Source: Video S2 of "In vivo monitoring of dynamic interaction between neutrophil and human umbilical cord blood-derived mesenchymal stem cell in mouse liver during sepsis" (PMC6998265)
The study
The authors give mice human umbilical cord blood mesenchymal stem cells (hUCB-MSCs) or saline intravenously, inject lipopolysaccharide (LPS) intraperitoneally 24 h later as a sepsis model, and film the liver of the living, anaesthetised animals by two-photon microscopy.

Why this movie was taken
It is the LPS-only condition (saline, then LPS at 0.5 mg/kg, imaged about 6 h after LPS; no stem cells given), one of four conditions compared. The mouse is LysM-GFP+/−. Green is endogenous GFP, which the authors use to mark neutrophils; red is Texas Red-dextran, marking the hepatic microvasculature. Single panel. Stacks were taken every 60 s, with a 1 µm interval and a stated depth of 40 µm; the printed clock runs from 00:00:00 to 00:42:00 (42 min). Scale bar 30 µm.

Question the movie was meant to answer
How many neutrophils are present in the liver of an LPS-treated mouse that received no stem cells, where are they relative to the vessels, and how do they behave over time?

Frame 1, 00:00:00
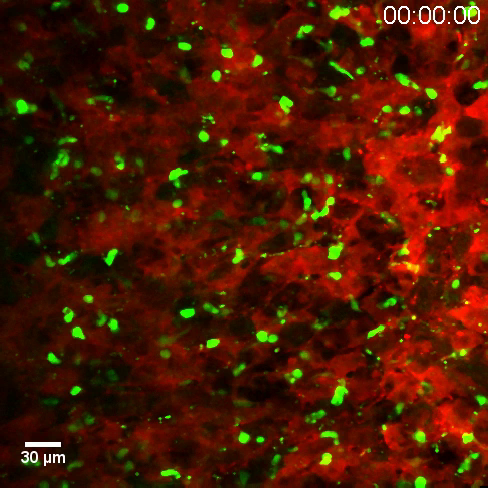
The liver's sinusoids are narrow, low-pressure capillaries that carry portal and arterial blood between plates of hepatocytes. Kupffer cells and fenestrated endothelium line them and screen that blood for microbial products. In other studies, LPS sensed through TLR4 makes these cells release cytokines and makes the sinusoid sticky, largely through endothelial hyaluronan binding CD44 on neutrophils, so neutrophils lodge in the capillaries themselves, with little need for selectin-mediated rolling. This movie asks how many accumulate, where, and whether they stay or crawl when no stem cells were given.

About six hours after LPS, the liver already holds many neutrophils: dozens of bright LysM-GFP cells, mostly about 10 µm across, are scattered singly or in small groups across roughly 0.4 mm of tissue. Many are compact, while others are elongated or irregular, as expected of cells squeezed in sinusoids or crawling, though one frame cannot separate these. Some dimmer cells may be deeper neutrophils or LysM-expressing monocytes and macrophages. Texas Red-dextran outlines dark, hepatocyte-sized islands but is hazy rather than confined to crisp channels, perhaps from out-of-focus signal or dextran passing into the space of Disse. Neutrophils lie over both bright and dextran-poor areas, so overlap alone does not establish whether they are inside vessels.

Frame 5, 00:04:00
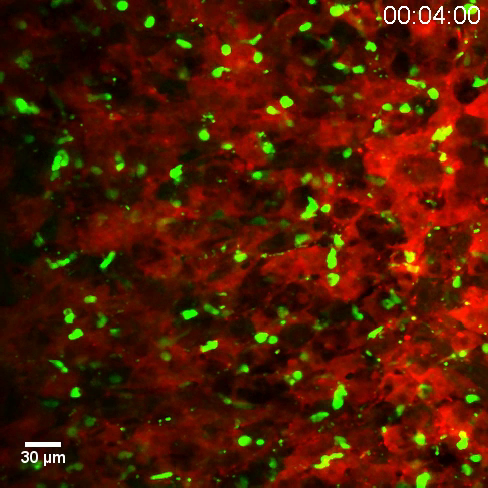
Between 0 and 4 min the neutrophils are mostly held in place while a minority actively crawl, so this is an adherent, living population rather than one passing with the blood. Many compact cells, including touching pairs, stay within a few micrometres of their starting points, and the hepatocyte-sized islands barely shift, so the movement is the cells' own. Near the centre, an elongated body beside a dextran-poor island separates into a rounded cell and a part that joins its neighbour, suggesting that it was two neutrophils in contact. Another neutrophil emerges from against a compact cell and moves roughly 10 µm away over about 3 min, a plausible pace for actin-driven crawling and far slower than blood flow. A thin cell meanwhile shortens into a compact one, as when a crawling neutrophil retracts its rear.

One neutrophil appears by 2–3 min and another fades, so recruitment and loss cannot be told from movement in depth. Overall numbers look similar.

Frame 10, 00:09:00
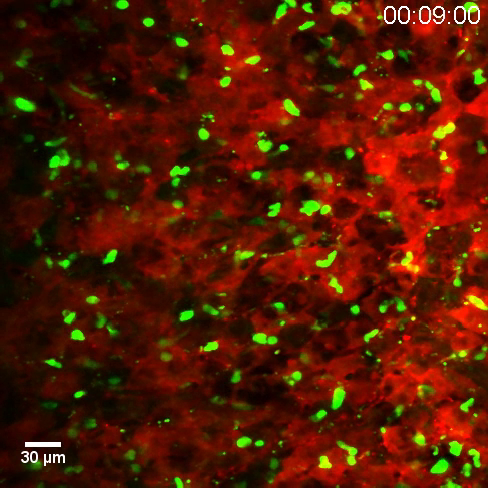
Neutrophils keep searching the liver locally, with crawling cells making and breaking contacts while others stay anchored beside stable hepatocyte islands. Near the upper edge, two separate neutrophils press together at 5 min and are coming apart from 7 min, so contact need not mean lasting capture. Another pair closes up as the smaller cell slips beneath its rounder neighbour, leaving a single elongated outline by 9 min, probably overlap in a narrow space.

The clearest directed movement is near the lower edge, where neutrophils approach one small dextran-poor patch. A large one crawls about 20 µm toward it between 4 and 9 min, another enters behind it from outside the field, and a third pulls its trailing end out of dextran-rich tissue and rounds up at the patch. A shared local cue, such as a damaged cell or chemokine, could draw them, though crowding in connecting channels is also possible.

Elsewhere paths show no common direction. Two central neutrophils come into view over minutes, which fits crawling from deeper tissue better than sudden arrest from flow.

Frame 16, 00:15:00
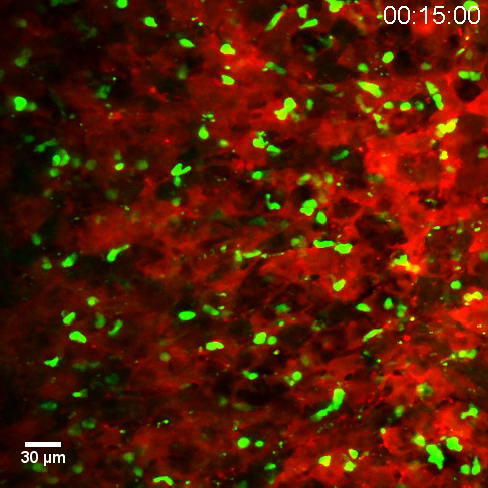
Neutrophils assemble into a first small cluster while others keep remodelling their contacts. Near the lower edge, the cells that had approached the dextran-poor patch meet from 10 min and fuse into one ragged mass of nearly 300 µm² by 11-12 min, several cells' worth. The mass opens partly by 14-15 min but its members stay beside the patch. Their approach from opposite sides resembles the start of a small swarm, although no cells from farther away turn toward it.

Low in the tissue, two neutrophils that were apart at 9 min meet end to end by 10 min and form one curved outline that persists to 15 min, probably following the bend of a sinusoid. Near the centre the opposite happens: an elongated neutrophil becomes broad and irregular at 12-13 min, then two bodies lie in line from 14 min. Either an overlapping pair separated or a second cell crawled in from another depth.

Some neutrophils stay put meanwhile: a short row along a dextran-poor island barely moves for 6 min, close to others that stretch and retract. The same inflamed liver therefore supports arrest, crawling and local gathering, probably through patchy adhesion and chemokine cues.

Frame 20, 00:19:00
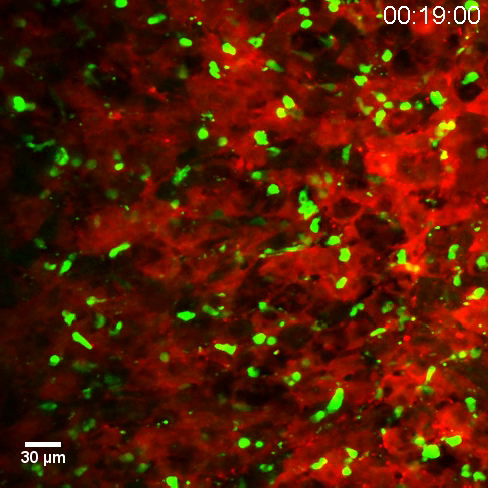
Neutrophils are switching between stretched and compact shapes, as adherent cells do when they crawl through narrow spaces. In the centre, a short rod-shaped cell draws out along the border of a dextran-rich area into a strand roughly 40 µm long by 19 min. It lies beside a thin beaded line that has been there since 0 min and does not move with it. This could be one neutrophil squeezing along a sinusoid or two overlapping end to end; the border position suggests a vessel wall but does not prove it. Nearby, an L-shaped neutrophil rounds up by 16 min, then shifts only about 6 µm by 19 min.

Contacts keep loosening. The two central cells in line part as one turns and the other shortens, and an upper doublet resolves into two bodies by 17 min. The curved outline low in the tissue is now pinched into unequal parts, supporting its origin as two cells. Meanwhile a dim body brightens above a central neutrophil from 17 min and joins it in a ragged outline, probably a cell arriving from another depth or a protrusion.

New neutrophils also come into view near the right edge from 17 min. The small cluster near the lower edge holds together, but the field as a whole is not converging on one focus.

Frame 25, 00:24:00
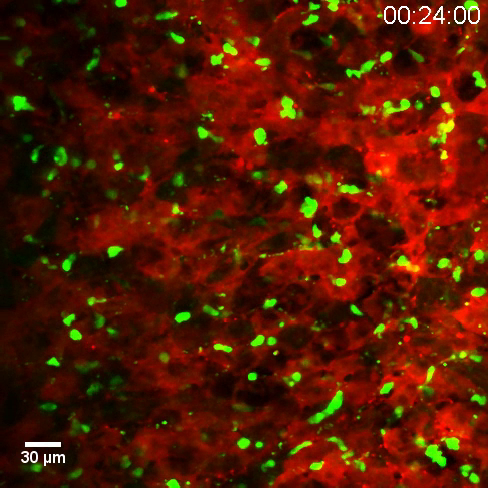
Neutrophils are crawling along the borders of hepatocyte-sized islands, and one now gives the clearest path so far. Starting as an elongated body beside a dextran-poor island, it stretches at 20 min, bends under the island by 22 min, draws out thinly at 23 min and is compact again at 24 min. It covers about 30 µm in 5 min, so roughly 6 µm/min, probably by actin-driven protrusion and rear contraction. A path that follows the island's edge fits a sinusoid, although the hazy dextran cannot exclude the space just outside it.

The central strand behaves like a second traveller. Its body slides on along the dextran-rich border past the fixed beaded line, then dims by 23-24 min, probably as it changes depth. The line is left as it was, so that line is not something this cell shed.

The ragged central neutrophil extends toward a dextran-rich border at 21-22 min, then appears compact, through retraction or departure of a second cell. In the upper right, one outline separates into two bodies by 24 min, the lower near neutrophils overlapping bright dextran; nearby, another joins an almost stationary neighbour. The lower-edge cluster stays in place, while most other exchange remains local.

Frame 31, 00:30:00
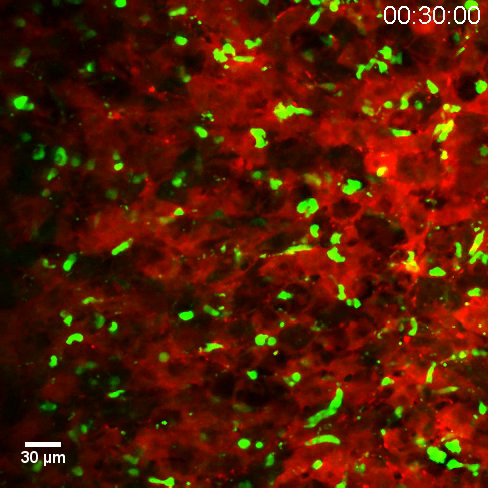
Neutrophils are gathering at more than one place on the dextran-rich side. Near the right edge, where a few had appeared earlier, an elongated neutrophil moves in from outside the field from 27 min and lies beside the others by 29-30 min, roughly doubling the bright GFP area there since 24 min. Near the lower edge, a body about 20 µm from the cluster stretches toward it at 29-30 min. Shared channels, local adhesion or a short-range chemoattractant could each explain this.

Along the central dextran-rich border, dim bodies on the stretch where the strand faded brighten and form one slender outline by 29-30 min. The original neutrophil returning to the imaged depth or a follower would explain this, so repeated use of one route is possible but unproven.

In the upper right, a dim body below a short row brightens from 26 min and is an elongated cell by 29 min, while another builds up within the brightest dextran area. This again favours crawling from another depth over sudden arrest from flow, and overlap with dextran still does not prove an intravascular position. An upper central cluster of lobes extends sideways from 26 min, probably as one member crawls off. Low in the tissue, the curved pair stays in place for all 6 min.

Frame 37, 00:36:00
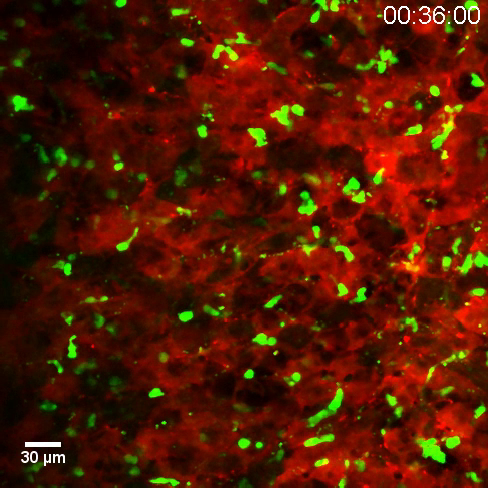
Neutrophils join existing groups while single cells alternate fast crawls with arrest. Near the lower edge, the front of the body that was stretching reaches the cluster at 31-32 min and merges, leaving its rear part behind as a separate cell. The largest mass there roughly doubles in area between 30 and 35 min, so this cluster gains at least one member from about 15-20 µm away. At the right edge, several elongated neutrophils now lie side by side, as cells would in parallel channels or packed along one surface. Farther cells show no common turn toward either group.

In the lower left, one neutrophil moves steadily about 30 µm sideways between 31 and 34 min, thin on the way, then becomes compact and stays put to 36 min. At roughly 10 µm/min this is still a crawling pace, and the stop is probably firmer adhesion or a local cue. The curved pair low in the tissue has meanwhile kept its place since 10 min, so holding can far outlast such pauses.

Near the centre, one broad outline stretches from 31 min and by 36 min is two bodies, the lower against the rim of a dextran-poor island. The large cell beside it also becomes two-lobed, probably an overlapping pair shifting apart. The slender body on the dextran-rich border contracts to a small, dimmer one.

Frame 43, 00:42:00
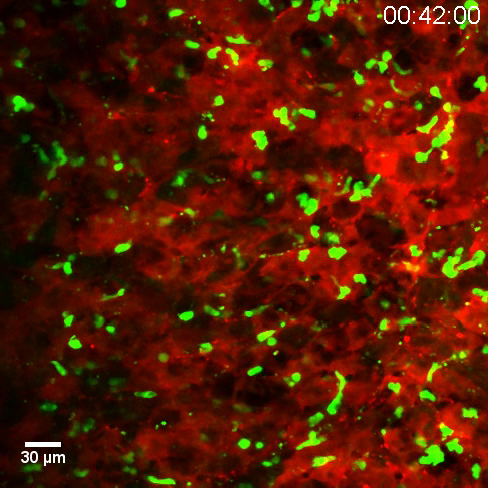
Neutrophils end the movie more abundant in view and more clustered than they began. Bright GFP area rises by about a fifth in these last 6 min, through recruitment, entry from the side or movement into the imaged depth. At the right edge, the side-by-side cells and their neighbours meet from 38 min and form one branched mass by 39-40 min. Right of centre, a neutrophil stretches out of the brightest dextran area and reaches a group beside a dextran-poor island by 40 min. In the upper right, another appears at 37-38 min and links by a thin process to cells along a dextran-rich strip. Gathering is thus happening at several sites at once.

Clusters also lose members: an elongated cell separates from the lower-edge mass by 40 min, and an upper-right cluster loosens. The curved pair low in the tissue finally parts by 41-42 min, one cell drawing out a thin process.

The lower-left neutrophil that had paused thins and goes back the way it came, about 27 µm by 40 min, then turns forward again. Its arrest was reversible and its direction not fixed, which fits patrolling along one channel. Another creeps about 14 µm along the rim of a dextran-poor area over 6 min, and an upper central curved neutrophil rounds up by 39-40 min. Hazy dextran leaves positions relative to vessel walls unresolved.

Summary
LPS turns the sinusoids into surfaces that hold neutrophils, in other studies largely through endothelial hyaluronan and CD44, without a need for rolling [PMC4330908]. Here, about 6 h after LPS, the liver already holds roughly 60-70 bright LysM-GFP bodies at 0 min, spread across about 0.4 mm of tissue. Most move less than 5 µm in the first 4 min. Others alternate arrest with crawling at about 6-10 µm/min, probably by actin-driven protrusion and rear contraction. One follows the edge of a hepatocyte-sized island at 19-24 min. Another crosses about 30 µm at 31-34 min, stops, then retraces its path by 40 min, so patrolling can reverse.

Over 42 min the bright GFP area grows by a third to two-thirds, depending on the brightness cut-off, mostly through merged groups on the dextran-rich side; dim fixed structures keep their brightness. A lower-edge cluster forms at 4-12 min as neutrophils approach a dextran-poor patch from opposite sides, and gains a neighbour at 31-32 min. A right-edge group builds from 17 min and forms a branched mass by 39-40 min. Attraction looks short-range: distant cells do not turn toward one focus.

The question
This movie answers it partly. Neutrophils are abundant throughout: about 70 separate bright bodies at 0 min and about 80 at 42 min by one fixed cut-off, an undercount once cells merge. In the study's unstimulated control movie the same cut-off finds only about 10, though one field from each animal and unknown display settings make this a rough comparison. Behaviour is the clearest part: prolonged arrest, intermittent crawling, changing contacts and local clustering. Position is unresolved. Cells lie over dextran-rich areas and beside dextran-poor islands, and some paths follow island borders, which suggests sinusoids. Dextran fills much clearer channels in the control, so the haze here could be leak, depth or labelling; it prevents separating intravascular cells from those outside vessels. The effect of leaving out stem cells cannot be read from this movie.

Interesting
1. Clusters grow in parallel. Groups at the lower edge, right edge, right of centre and along a dextran-rich strip are all larger at 42 min than at 0 min. In damaged tissue, neutrophils can organise swarms through LTB4 they release themselves [PMC7372224]; small swarms could be starting here, or cells could be crowding in sticky sinusoids. Confidence is high for growth of visible groups, low for cause. Three-dimensional tracking with LTB4-receptor blockade would test this.

2. Some cells never leave. A low central pair and a compact cell left of centre stay within about 7 µm from 0 to 42 min. They could be firmly arrested neutrophils or LysM-expressing macrophages. Confidence is high for immobility, low for identity. Ly6G and F4/80 labelling, then CD44 blockade, would separate these.

3. A fixed beaded line runs beside a crawling route. It is present at 0 min and unchanged at 42 min, while a neutrophil slides past it at 15-23 min, so that cell did not leave it. It may be older neutrophil fragments, a macrophage process or autofluorescence along a vessel. Confidence in its nature is low. GFP-negative controls, spectral imaging and an endothelial label would help.

